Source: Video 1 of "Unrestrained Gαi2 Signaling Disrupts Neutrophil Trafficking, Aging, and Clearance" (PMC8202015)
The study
The authors use mice with a knock-in mutation (G184S) in the G-protein subunit Gαi2 that blocks its binding to RGS proteins, which normally shorten Gαi signalling. They compare wild-type (WT) and G184S neutrophils in several organs and after various stimuli.

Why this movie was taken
It is the unstimulated (PBS-injected) comparison for movies of bone marrow after mobilising agents. Two-photon intravital microscopy of skull bone marrow in living, anaesthetised mice, described as LysM-GFP bone marrow reconstituted. Left panel: WT + PBS. Right panel: G184S + PBS. Green: LysM-GFP, marking neutrophils. Red: Evans Blue injected into the blood, outlining blood vessels. Blue: second harmonic signal from collagen/tissue (colour key given for the matching still figure). Each panel has its own clock: left runs 0 to about 59 min 48 s, right 0 to about 55 min 48 s, so playback speeds differ slightly. Scale bars 50 µm.

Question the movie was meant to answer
How are neutrophils distributed in the bone marrow and its vessels without stimulation, how do they move, and do WT and G184S differ?

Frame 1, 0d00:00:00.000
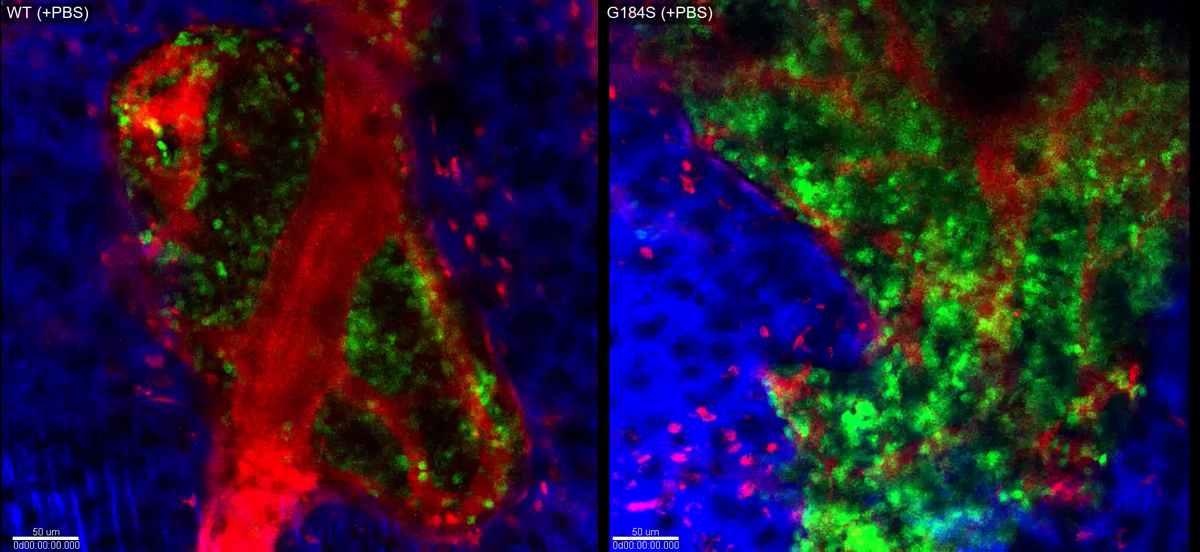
Skull bone marrow makes and stores neutrophils in cavities within the bone, and mature cells leave by crossing the walls of thin sinusoids into the blood. From other work, CXCL12 acting on CXCR4 retains neutrophils, while CXCR2 ligands promote their release. Both receptors signal through Gαi proteins, including Gαi2, and RGS proteins normally end that signal by speeding GTP hydrolysis. G184S Gαi2 escapes this brake, so the movie asks whether prolonged signalling alters where neutrophils sit or how they move before any mobilising stimulus.

At the start, both marrows hold most of their neutrophils in the tissue between vessels. In WT, LysM-GFP cells occupy islands beside a wide, Evans Blue-filled vessel and its branches, some lining the vessel and cavity margins, while the main lumen contains few distinct GFP cells. In G184S, neutrophils pack a broader cavity threaded by narrower vessels, with bright clumps near the collagen-rich bone edge. The dye-positive spots within bone are probably osteocyte spaces or small vascular channels.

The G184S marrow looks fuller, which could reflect greater retention or production, but the two fields differ in anatomy and probably depth. LysM-GFP also marks some monocytes and macrophages, usually more dimly. Motility cannot be judged yet.

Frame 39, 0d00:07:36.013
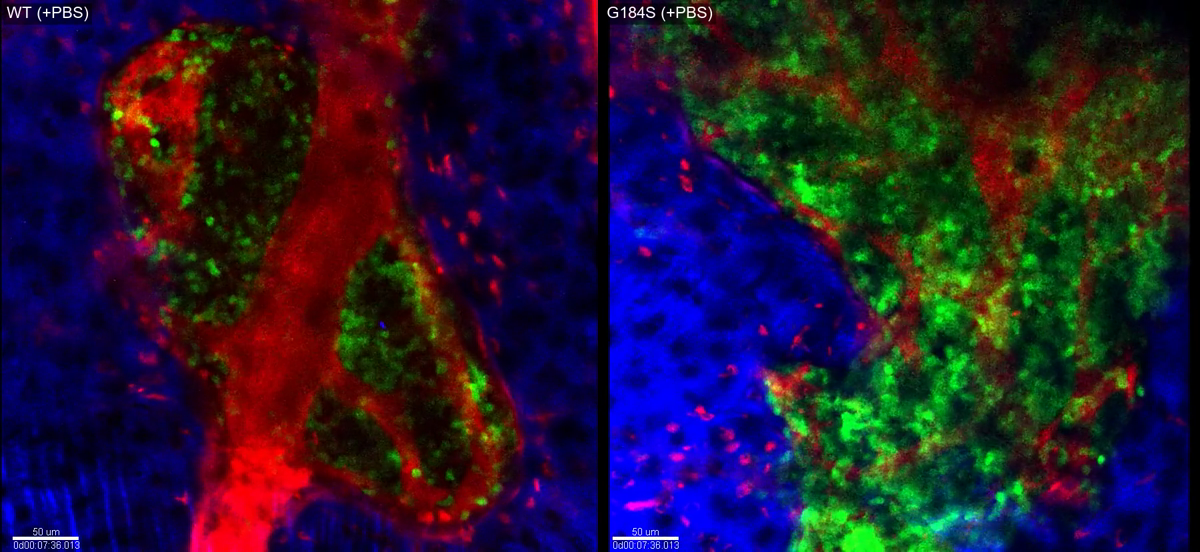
Both marrows are holding their neutrophils in place, as expected of a resting reserve. In WT, the brightest LysM-GFP cells, including those in the lower part of the large island and the one beside the strongly dye-filled vessel, keep the same neighbours for more than seven minutes. Cells that can be followed typically shift only 1-2 µm in five minutes in either genotype; one crawling at 5-10 µm/min, as reported in other tissues, would have covered 25-50 µm. Adhesion and CXCR4 retention probably hold them, though many may be immature and poorly motile.

The WT circulation, by contrast, is busy. Small GFP-positive cells appear in the lumen of the wide vessel in about four of every five scans, mostly for one scan each and often along the walls. Between about 2:00 and 2:24, probably one cell shifts along the island-side wall by some 20 µm per 12 s scan, away from the strongly dye-filled end, as a rolling neutrophil would. Two other cells stay at the opposite wall throughout, so some contacts last. None is seen crossing from tissue, so these need not be newly released cells.

The G184S clusters also persist along the bone edge and between sinusoids, so prolonged Gαi2 signalling causes no obvious mass movement. Its vessels look clearer probably because the focal plane shifted, so this is not evidence of dilation.

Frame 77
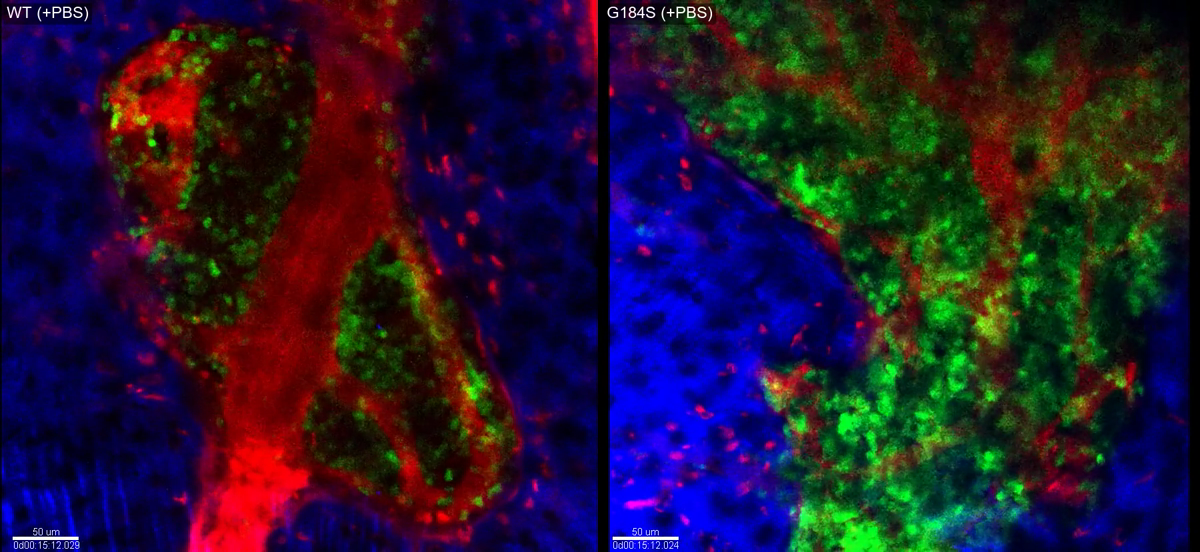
Both marrows continue to hold their neutrophil reserve, and a second interval of over seven minutes brings no visible wave of release. In WT, the bright cells beside the dye-filled space in the upper island largely keep their positions, as do the clusters along the outer margin of the lower island. GFP-positive cells still pass through the wide vessel, appearing in more than half of the scans without building up. At 11:48 one is drawn out over about 30 µm along the vessel's direction and is gone by the next scan, so it was probably carried or rolling during the scan. The two cells at the opposite wall remain.

In G184S, the bone-edge clusters and the small pocket of cells between bone and sinusoid also persist, with only small local changes in brightness and outline. A GFP-positive cell appears near 8:50 at the edge of a small tissue post within the widest sinusoid and lasts only a scan or two, so brief contacts with the circulation occur here too. GFP and Evans Blue overlap steadily where sinusoids meet near the middle of the cavity. Free-flowing cells would not stay there, so these are probably neutrophils against or inside the sinusoid wall, or simply tissue cells above or below it.

Prolonged Gαi2 signalling therefore does not visibly mobilise this population at rest, perhaps because CXCR4 retention signals outweigh release signals.

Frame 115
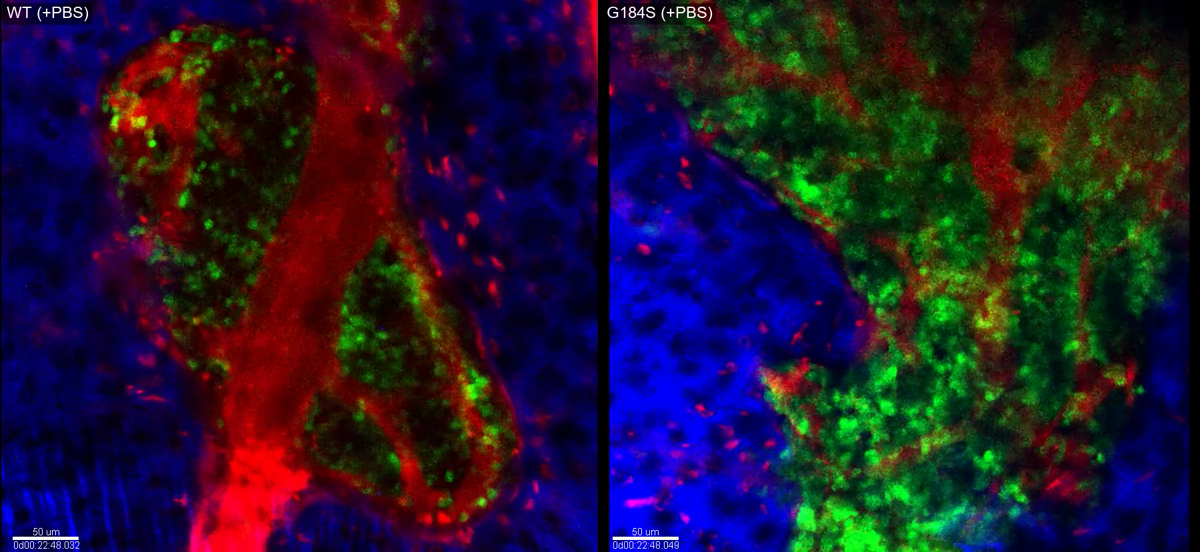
Both marrows still keep most of their neutrophils in place, while in WT cells go on moving past the wall of the wide vessel. At 20:12 a GFP streak over 30 µm long appears along the wall opposite the upper island, drawn out in the vessel's direction, and is gone 12 s later. Shorter GFP spots appear in the lumen or at either wall in about three of every five scans, usually for one scan. These are probably neutrophils rolling or passing along the endothelium. Their origin is unseen, so they are not proof of exit from marrow. Two rounder cells at the opposite wall stay throughout the interval, suggesting firm adhesion there or a place just outside the lumen.

Within the WT tissue, the bright row of cells bordering the dye-filled space in the upper island becomes more compact, consistent with local crawling or shape change, though a slight focal shift could contribute.

G184S clusters persist. Brief GFP signals also come and go in its widest sinusoid, so passing cells are not a WT peculiarity; denser GFP around its other vessels would hide them, and their frequencies cannot be compared fairly.

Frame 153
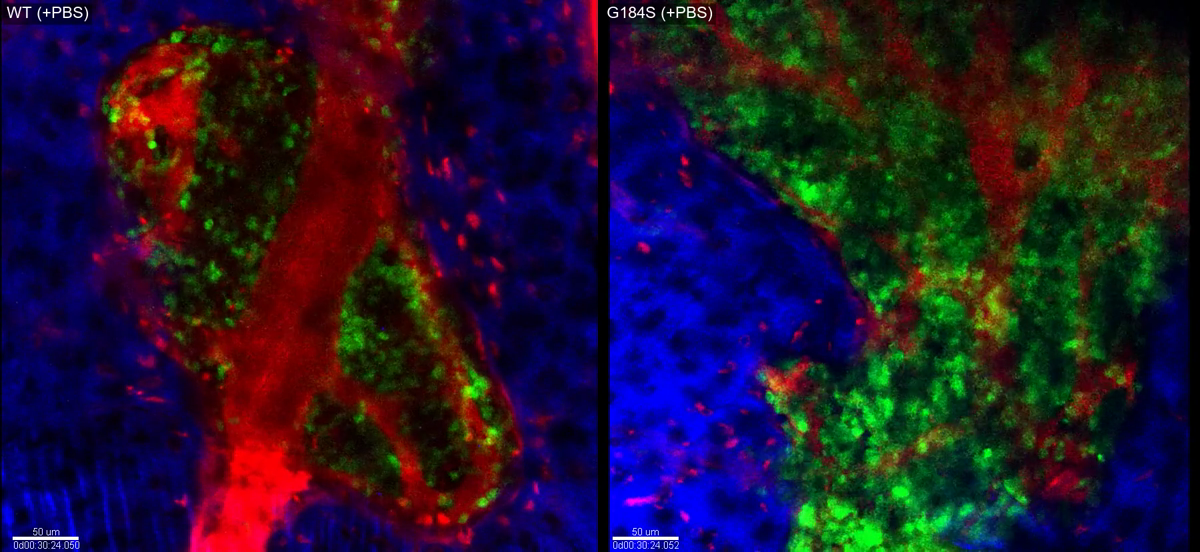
Half an hour in, both marrows still hold their neutrophils as a stable store, and neither shows a stream of cells leaving or GFP cells building up in the larger vessels. Traffic through the WT wide vessel is at its lightest so far: GFP-positive cells appear in about two of every five scans, among them two at once at 28:36.

In WT, the brightest cell of the row bordering the dye-filled space in the upper island changes outline from scan to scan after about 28 min, then narrows, dims and stretches back toward its neighbours. The bright cell just below, beside the small dye-free pocket, keeps its brightness. A pure depth shift would probably have dimmed both, so local crawling or shape change is more likely, though depth may contribute.

In G184S, neighbouring cells change outline and brightness within the crowded tissue, but the clusters keep their overall arrangement, and GFP still overlaps Evans Blue at the sinusoid junction. GFP across this panel has faded by almost a fifth since the start, and the collagen signal fades similarly, so a change in depth or clarity is a likelier cause than departure. Prolonged Gαi2 signalling probably leaves resting retention largely intact, though this crowding prevents a fair comparison of single-cell speed.

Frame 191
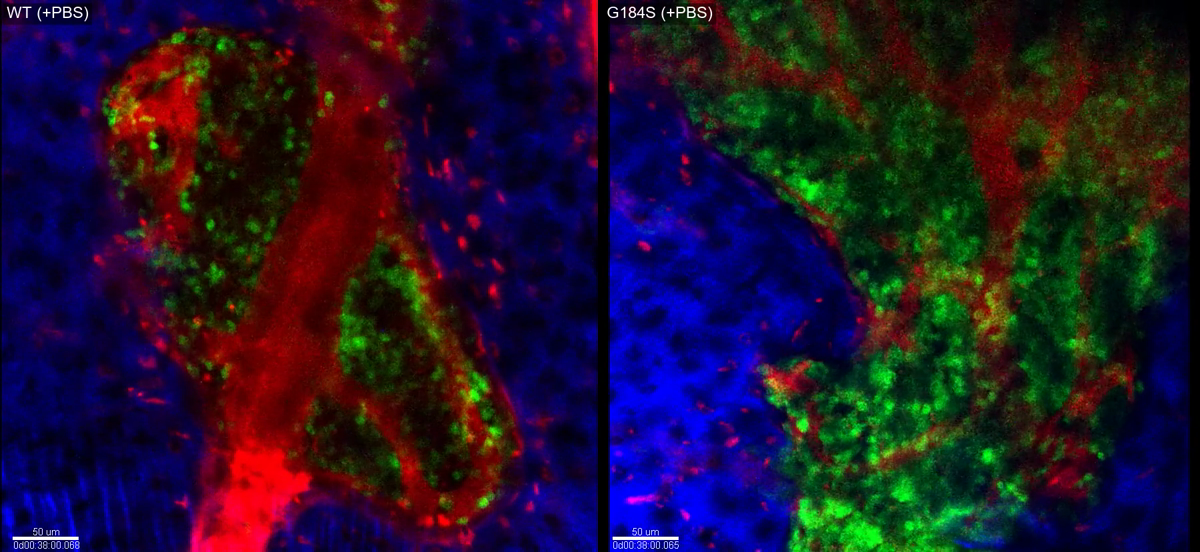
Neutrophils roll along the WT endothelium in view, while the tissue store stays in place. From 31:48 to 32:12 a GFP-positive cell, probably the same one, advances about 17 µm along the wall beside the upper island, roughly 45 µm/min. This is far faster than the neighbouring tissue cells and too slow for free flow, so it fits slow rolling. At 37:48 five or more evenly spaced GFP spots line the same wall, probably one or a few rolling cells caught repeatedly while the scan was built. At 38:00 two cells sit just inside this wall. The spots leading up to them lie inside the vessel along its wall, so arrival in the blood is likelier than exit from the adjacent marrow, although no crossing could be ruled out. The two cells at the opposite wall are still present, the upper one having shifted by only a few micrometres.

Within the upper WT island, the bright cell beside the dye-filled space and many individual cells farther in keep their positions, supporting retention over crawling. In G184S, the bone-edge and lower clusters persist, as does the GFP overlap at the sinusoid junction, though GFP continues to fade across the panel. Prolonged Gαi2 signalling still produces no visible mobilisation, but WT wall contacts in one field cannot establish a genotype difference.

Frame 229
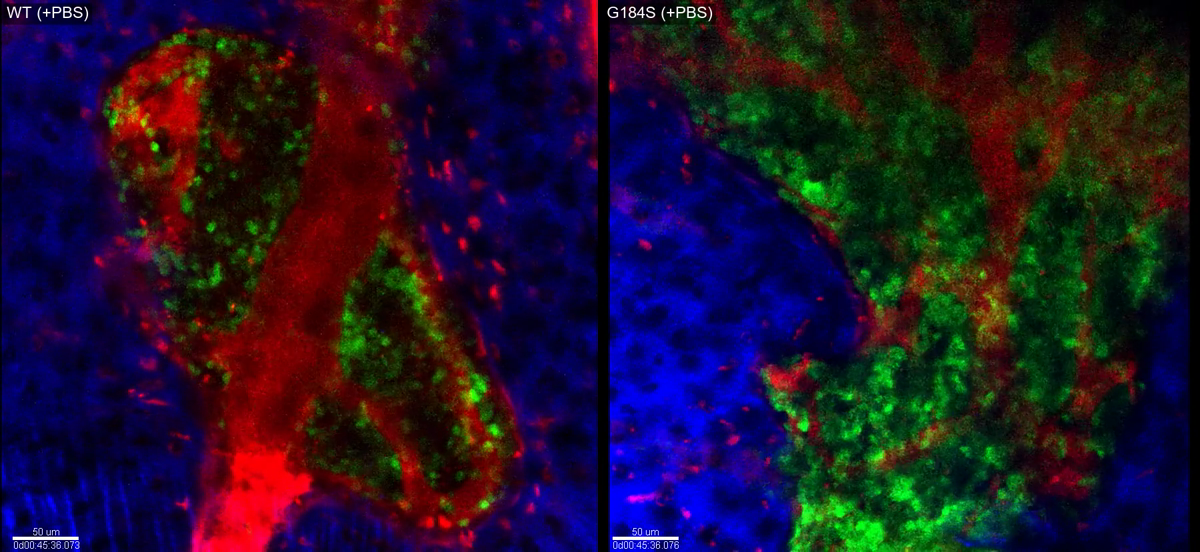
The contacts beside the upper WT island prove brief, and one is seen to let go, while both marrows keep their reserve. Of the two neutrophils just inside the wide vessel, the brighter has left its place by 38:12. The smaller stays at one spot on the wall until 39:00, then lengthens, moves about 15 µm along the wall by 39:36, and is no longer distinct at 40:12. It kept to the wall rather than entering tissue, so arrest followed by crawling or rolling away fits best. From other work, selectins support rolling and integrins support arrest; this movie reports neither.

The rounder cell on the opposite wall behaves differently: it remains bright and in place to the end of the interval, with a dimmer companion farther along. It is either firmly adherent or lies just outside the lumen. Other GFP-positive cells pass in about two of every five scans.

In G184S, a bright cell beside the small dye-filled channel near the bone corner holds its place throughout, even as GFP outlines around it change modestly. Closeness to a possible exit route, even with prolonged Gαi2 signalling, is therefore not enough to trigger departure at rest. The local remodelling could be small cell movements or slight changes in depth; I see no directed stream toward the sinusoids.

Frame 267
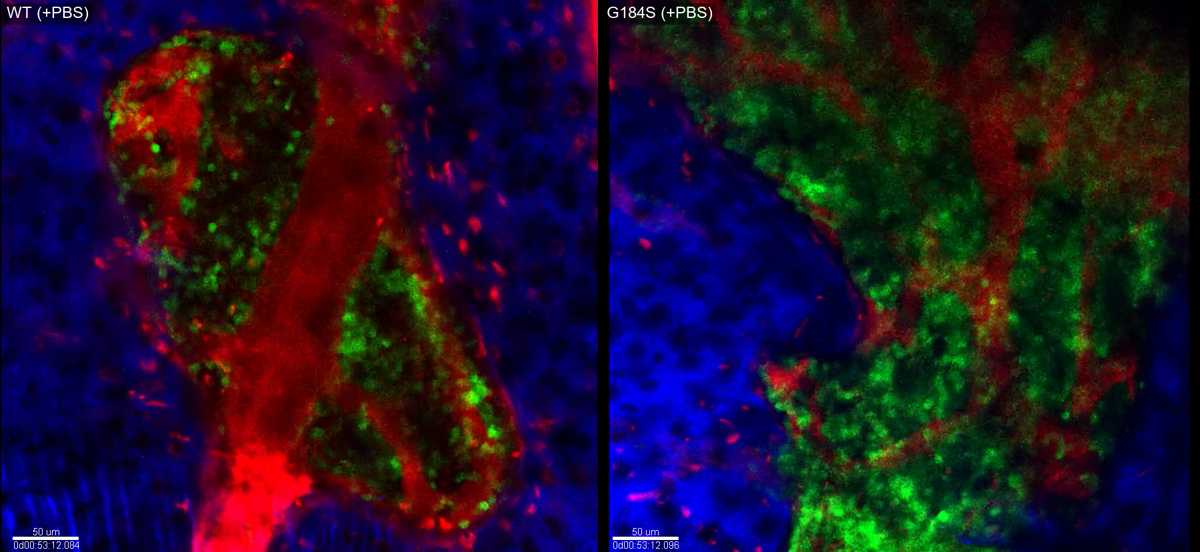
Both marrows keep most of their neutrophils in the tissue, and I see no stream of cells into blood. In WT, the bright cell beside the dye-filled space in the upper island stays put while its neighbour, overlapping the Evans Blue, works locally: it rounds up near 48 min, draws up to the bright cell by about 49 min, then stretches away again by 50:24. It fits a motile cell probing at or near a vessel wall without leaving. In the wide vessel, GFP-positive cells still appear in about half of the scans. Probably one of them moves in steps along the island-side wall from 49:12 and pauses there from 50:00 to 50:24, as rolling with a short arrest would look.

In G184S, the bone-edge clusters persist, but the bright cell beside the channel at the bone corner becomes less distinct after about 51 min. The channel now appears to run into the sinusoid crossing the lower cluster, so it is probably a sinusoid branch rather than an isolated space. GFP across the panel is now more than a third below its starting level. The collagen signal has also fallen, so depth or clarity probably explains much of this; bleaching or some real loss cannot be excluded. Departure of the corner cell is therefore not shown, and resting retention still looks broadly similar in both genotypes.

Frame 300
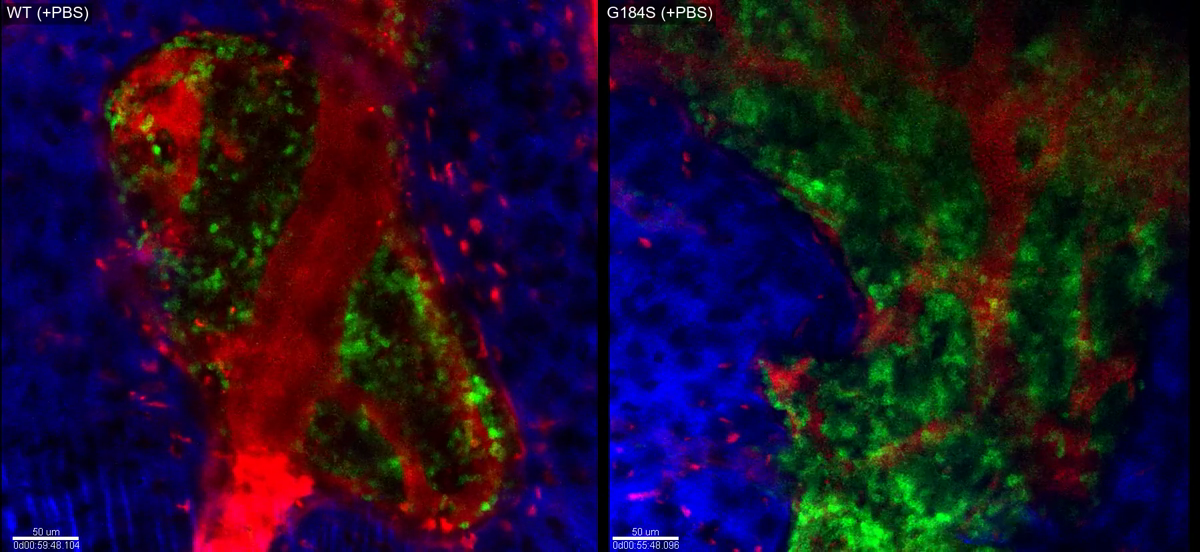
The WT marrow ends the hour as it began, with its neutrophils held in the tissue. Over the last six and a half minutes, the brightest LysM-GFP cell in the upper island stays in its small dye-free pocket, ringed by Evans Blue. Its neighbours deeper in that island keep their arrangement, as do the clusters along the lower island's outer margin. GFP-positive cells still pass through the wide vessel or touch its walls in about half of the scans without accumulating, and the rounder cell on the wall opposite the upper island is still there, having held within a few micrometres for the whole hour.

The G184S record ends at 55 min 48 s and then holds its last image, so only the first two and a half minutes are informative. The bone-edge clusters and GFP overlap at the sinusoid junction persist, though dimmer than before, with no visible release.

Across the movie, neutrophils in the blood repeatedly meet the vessel wall, while resting release from tissue is too slow or rare to see as a stream in either genotype. In earlier work, G184S neutrophils accumulated in marrow and mobilised poorly; the fuller G184S cavity fits that, but one field per genotype cannot establish it. Any defect in release may need a mobilising stimulus to become visible.

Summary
Bone marrow stores neutrophils between thin-walled sinusoids. From other work, CXCL12-CXCR4 signalling retains them and CXCR2 ligands favour release (PMC6767022); both receptors use Gαi proteins, including Gαi2, which RGS proteins normally restrain. From 0 min, LysM-GFP cells sat mainly in tissue: along the margins of WT islands beside a wide vessel, and packed through a broader G184S cavity threaded by narrower sinusoids. Most clusters kept their positions to 59 min 48 s in WT and 55 min 48 s in G184S, with no stream into blood. Tissue cells that could be followed typically shifted only 1-2 µm in five minutes.

The WT wide vessel was never quiet. GFP-positive cells appeared in its lumen or at its walls in roughly half of all scans, most often in the first ten minutes or so, usually for one scan. Some moved along the wall as rolling cells would (about 2:00-2:24 and 31:48-32:12). One arrested at 38:00, stayed about a minute, moved on along the wall and was no longer distinct by 40:12. Two cells at the opposite wall stayed the whole hour. Brief GFP signals also came and went in the widest G184S sinusoid.

GFP fell by about 40% across the G184S panel but by less than a tenth in WT. The collagen signal fell by about a third in both panels, so this is partly a change in depth or clarity and should not be read as release.

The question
The movie answers this partly. For resting distribution it is fairly clear: neutrophils lie mostly outside the large vessels in both genotypes, shown at 0, 15 min 12 s, 30 min 24 s, 45 min 36 s and the end. For movement, it shows two states: tissue cells that stay put and make small local changes, and blood cells that pass, roll or briefly stop at the vessel wall. No cell was seen crossing from tissue into blood. The genotype comparison is not settled. G184S marrow looks fuller, but anatomy and probably depth differ, and only one field per genotype is shown. Small tissue shifts were similar in both, but crowding and fading prevent fair single-cell tracking and fair counts of wall contacts in G184S.

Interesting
1. WT neutrophils rolled along the wide vessel's wall, and one arrested for about a minute before moving on. I am fairly confident of wall contact and movement along the wall, less so of identity between scans. Whether any had just left the marrow is unknown. Faster imaging with intravenous anti-Ly6G, with and without selectin or integrin blockade, would separate blood-derived from emerging cells.

2. The interiors of WT islands contain many GFP-poor areas, while bright cells often line the margins. Mature neutrophils may gather near vessels, with immature or other blood cells deeper inside. Confidence is low to moderate, because depth affects brightness. Cleared whole-mount marrow stained for Ly6G, CXCR2 and endothelium would test it in both genotypes.

3. GFP overlapped Evans Blue at a G184S sinusoid junction throughout, weakening steadily to under half its starting level. Neutrophils may linger on or within the wall there, perhaps through prolonged chemokine signalling; confidence is low, since overlying tissue cells fit too and the whole panel faded. Z-stacks with labelled endothelium, compared at matched WT junctions, would decide.

